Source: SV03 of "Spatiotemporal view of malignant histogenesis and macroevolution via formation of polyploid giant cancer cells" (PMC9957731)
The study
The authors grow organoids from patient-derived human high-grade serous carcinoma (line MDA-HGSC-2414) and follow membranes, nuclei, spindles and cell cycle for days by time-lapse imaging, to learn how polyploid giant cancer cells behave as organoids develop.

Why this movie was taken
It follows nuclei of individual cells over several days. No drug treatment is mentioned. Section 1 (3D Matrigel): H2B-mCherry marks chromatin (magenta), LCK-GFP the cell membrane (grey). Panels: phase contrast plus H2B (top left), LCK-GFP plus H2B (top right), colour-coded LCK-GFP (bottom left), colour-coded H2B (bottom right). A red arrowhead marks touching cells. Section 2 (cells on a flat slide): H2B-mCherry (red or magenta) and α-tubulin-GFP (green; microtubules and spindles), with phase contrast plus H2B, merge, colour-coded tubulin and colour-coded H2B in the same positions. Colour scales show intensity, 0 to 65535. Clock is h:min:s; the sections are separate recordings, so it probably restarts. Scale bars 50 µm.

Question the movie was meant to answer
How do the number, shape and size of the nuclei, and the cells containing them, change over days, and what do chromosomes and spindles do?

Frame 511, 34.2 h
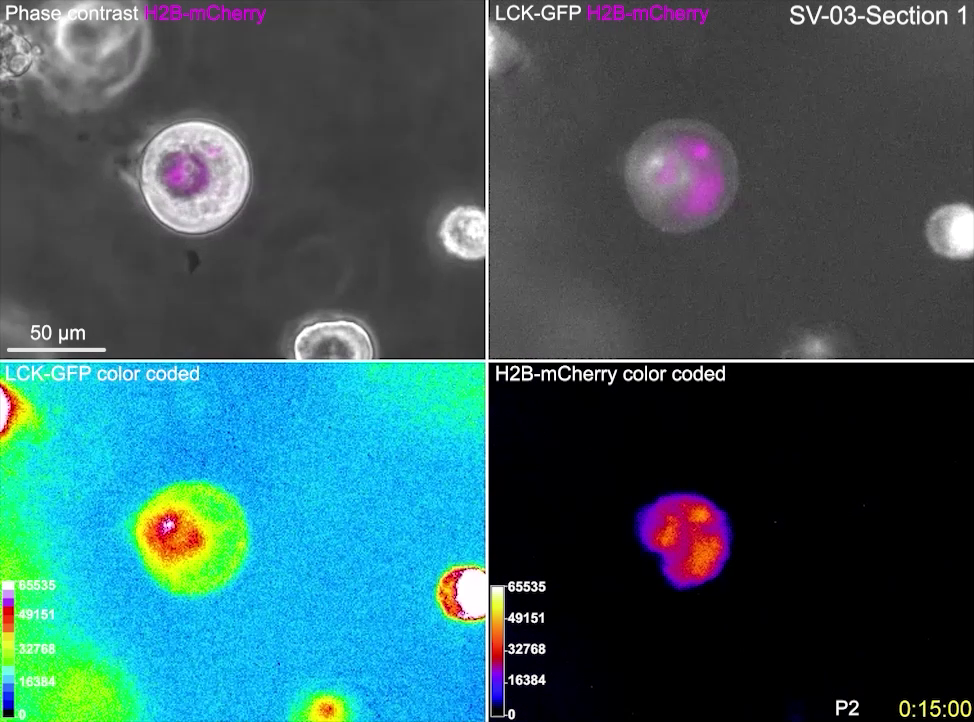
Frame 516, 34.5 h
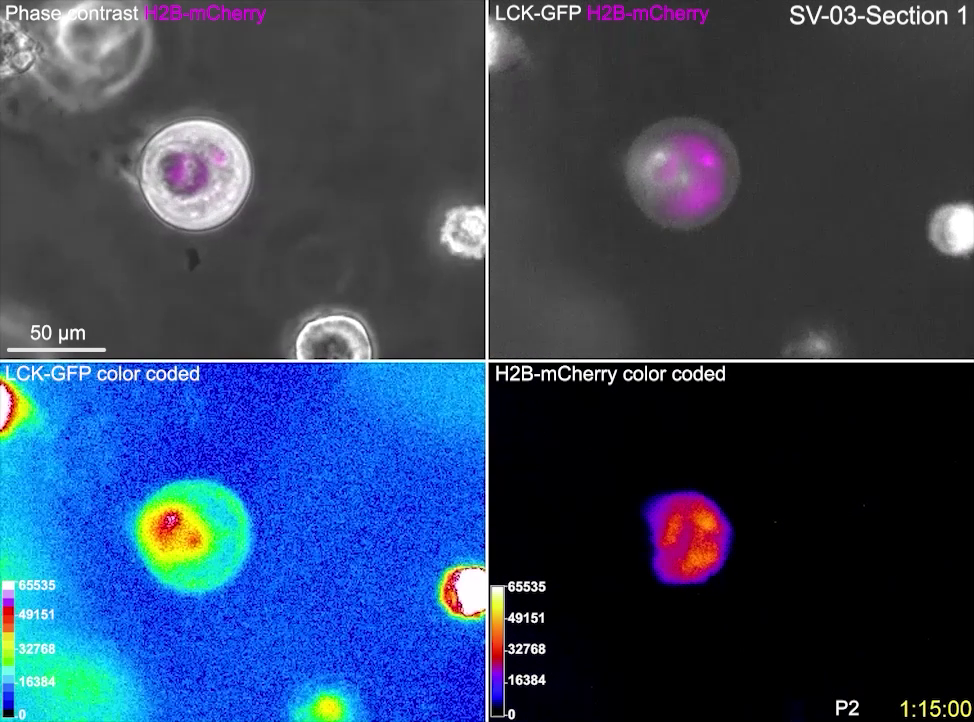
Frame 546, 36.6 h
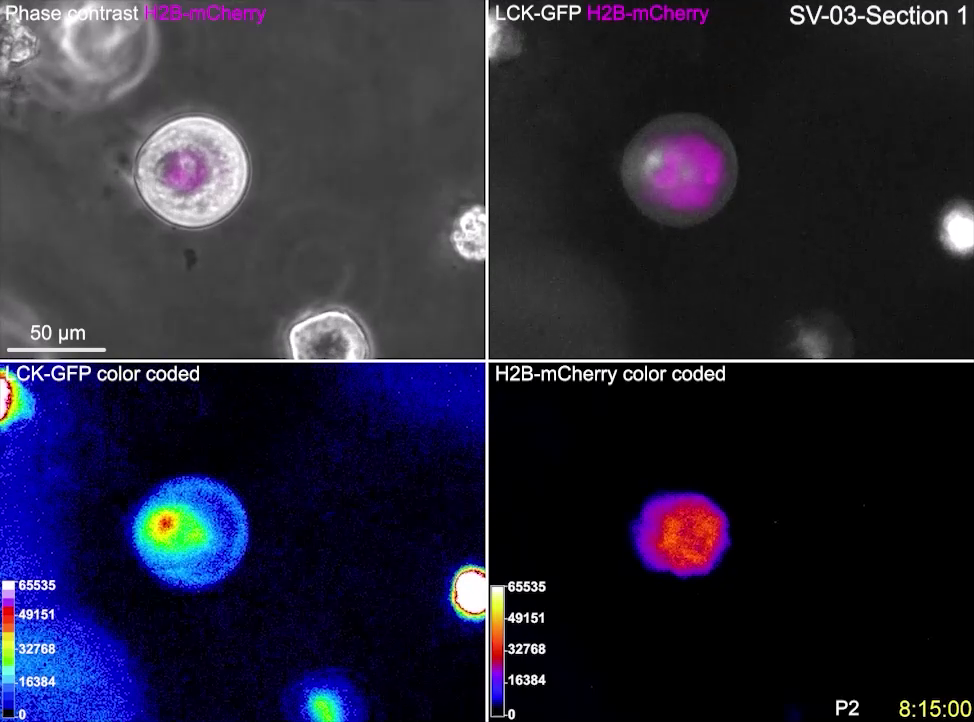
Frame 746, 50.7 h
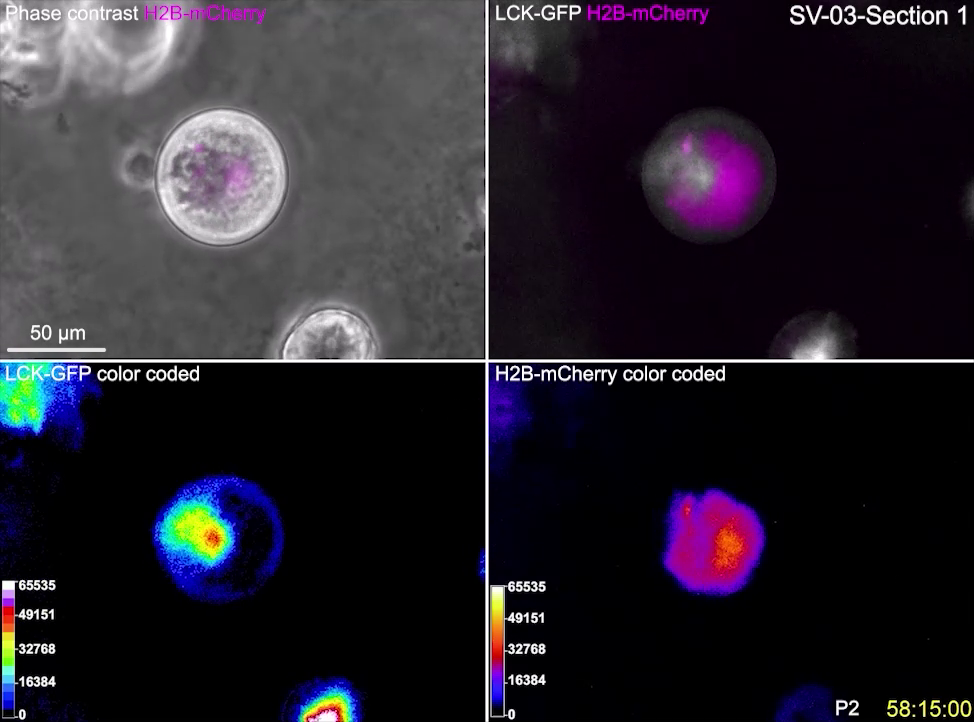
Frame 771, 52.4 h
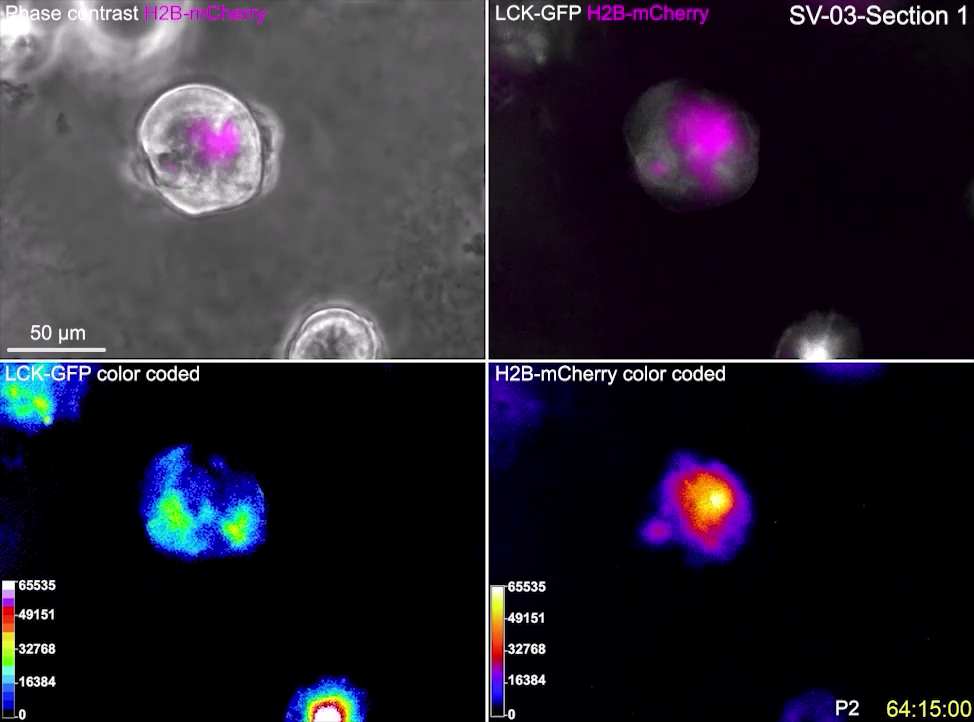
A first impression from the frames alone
One surface site seems to persist from a mitosis-resistant LCK-GFP focus to a pointed bump and then to the bud base. Seen: at 113:30 (P1) the only LCK-GFP that does not disperse is a small focus at the cell edge on the upper left. From 0:15 (P2) the GFP-rich region abuts the left edge, which is slightly pointed there in many frames (0:15, 8:15, 9:15, 74:15, 90:15). The bud is attached on that side, with a GFP cone leading to it at 106:15. The earlier notes treated the focus and the bud separately. Inference: a stable cortical landmark, such as an old failed-cytokinesis bridge, a midbody remnant or an entotic junction, may anchor the endomembrane and fix where the bud leaves. Cell rotation and the P1-P2 gap weaken the link.

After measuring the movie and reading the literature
Giant cancer cell keeps one membrane-rich side
One giant ovarian cancer cell kept its membrane-rich region facing roughly the same side for days, and its two lasting DNA-containing buds left from that side, but a single lasting surface spot that fixes where buds leave is not shown.

The proposal was that one surface spot links a GFP focus in the third mitosis, a pointed bump and the base of the final bud. The test it needs first, continuity of the spot, came out against it. The focus sits at the rim in two hourly frames, is lost in the next, and in the second recording the GFP maximum is usually inside the cell. The bump was already outside the rim before the focus appeared, 16-29 degrees away from it. The decisive tests, midbody or junction markers and the original 15-minute stacks, cannot be run here.

What is seen is broader. In this one cell the GFP-richest edge faces within 30 degrees of 165 degrees in 123 of 129 hourly frames from 213 to 745, spanning the second and third mitoses and the join between recordings. It did so in only 8 of 21 frames before that; from 773 to 911 it is 14 of 35, with a mask that merges with the bud, and then 19 of 19. Mean direction shifted by 10 degrees over the second mitosis and 33 over the third; the fourth could not be compared reliably.

The two lasting buds are both on this side: at 155 degrees after the first multipolar mitosis, later reabsorbed, and at 185-195 degrees after the fourth. The second follows an LCK-ringed, H2B-positive body that reaches the rim and protrudes; the paper calls this ring a fecundity cell. But two of four mitoses gave no bud, and the first and fourth also pushed out lobes elsewhere, including a chromatin-filled one at the top that retracted. The side is therefore not exclusive, and two buds within 40 degrees could be chance.

Elsewhere, one cell in SV05 has bump and membrane-rich side together with the nucleus opposite, closely at first and loosely later; they turned together over 30 degrees, but no mitosis was recognised. In SV02 the membrane-rich side is opposite the nucleus, but the bump test failed or disagreed.

The best account is a loosely kept nucleus-to-membrane axis, with internal cells tending to leave on the membrane-rich side. A gel pocket left by cell entry and the first bud would look the same. The paper describes polarised membrane pockets in another cell; I did not find persistence of side in what I read, and Fig. S4 could not be opened. The ascidian polar body is the nearest precedent for repeated extrusion at one site. Cause and generality are untested.

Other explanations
1) External cue, about 25%: gel pocket or tract left by cell entry and bud 1, or debris from the upper-left neighbour. For: the outside object is nearly GFP-free and persists; faint GFP specks lie toward the neighbour; the axis hardly turns in the main movie. Against, weakly: in SV05 bump and GFP turn together over about 30 deg (r = 0.80, frames 57-230; one cell, smooth trends), and its neighbour lies elsewhere.
2) Chance, about 10%: two buds within 40 deg of one another are not rare (about 22% if directions are uniform in the plane), and the GFP frames are autocorrelated.
3) One inherited cortical landmark (midbody remnant, failed bridge, entotic junction), about 8%. For: partner entry, bud 1 and bud 2 fall within about 60 deg. Against: no continuous spot, bump offset from focus, no marker.
4) Display or splice artefact for the side, about 2%: the P2 start resets brightness, but the side is the same at 509 and 513.

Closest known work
Nearest: PMC9957731 (source, opened in part): same cell, same buds and pockets; left as new is only the measured persistence of side in this cell. PMC7760350 (opened, passages): ascidian polar body 2 leaves at the polar body 1 site (15/15), with a marked midbody remnant and correlative data; here there are 2 buds in 1 cell, no marker, and 20-40 deg scatter. PMC12904004 (opened, passages): lipid rafts enriched at budding sites of irradiation-induced giant cancer cells; no repeated site in the passages read. Abstracts only: PMC4089188 (yeast-like budding of giant cancer cells), PMC7521479 (axis memory through mitosis), PMC10418304 and PMC5624876 (entosis).

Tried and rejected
Continuous focus tracking: lost at 493. Bump-GFP co-variation in the main movie: r = 0.09. Before/after comparison over the 4th mitosis: unreliable, merged mask. GFP-contour bump measure in SV05: unstable, replaced by phase. SV02 section 2 bump measure: failed or negative. Scripts without usable output: checks. Fig. S4 image: not obtainable. Corrected from my first version: pooled '85% of frames' replaced by window counts; chromatin is outside the rim by about 761-765, not first at 781; non-left protrusions and bud-free mitoses added.

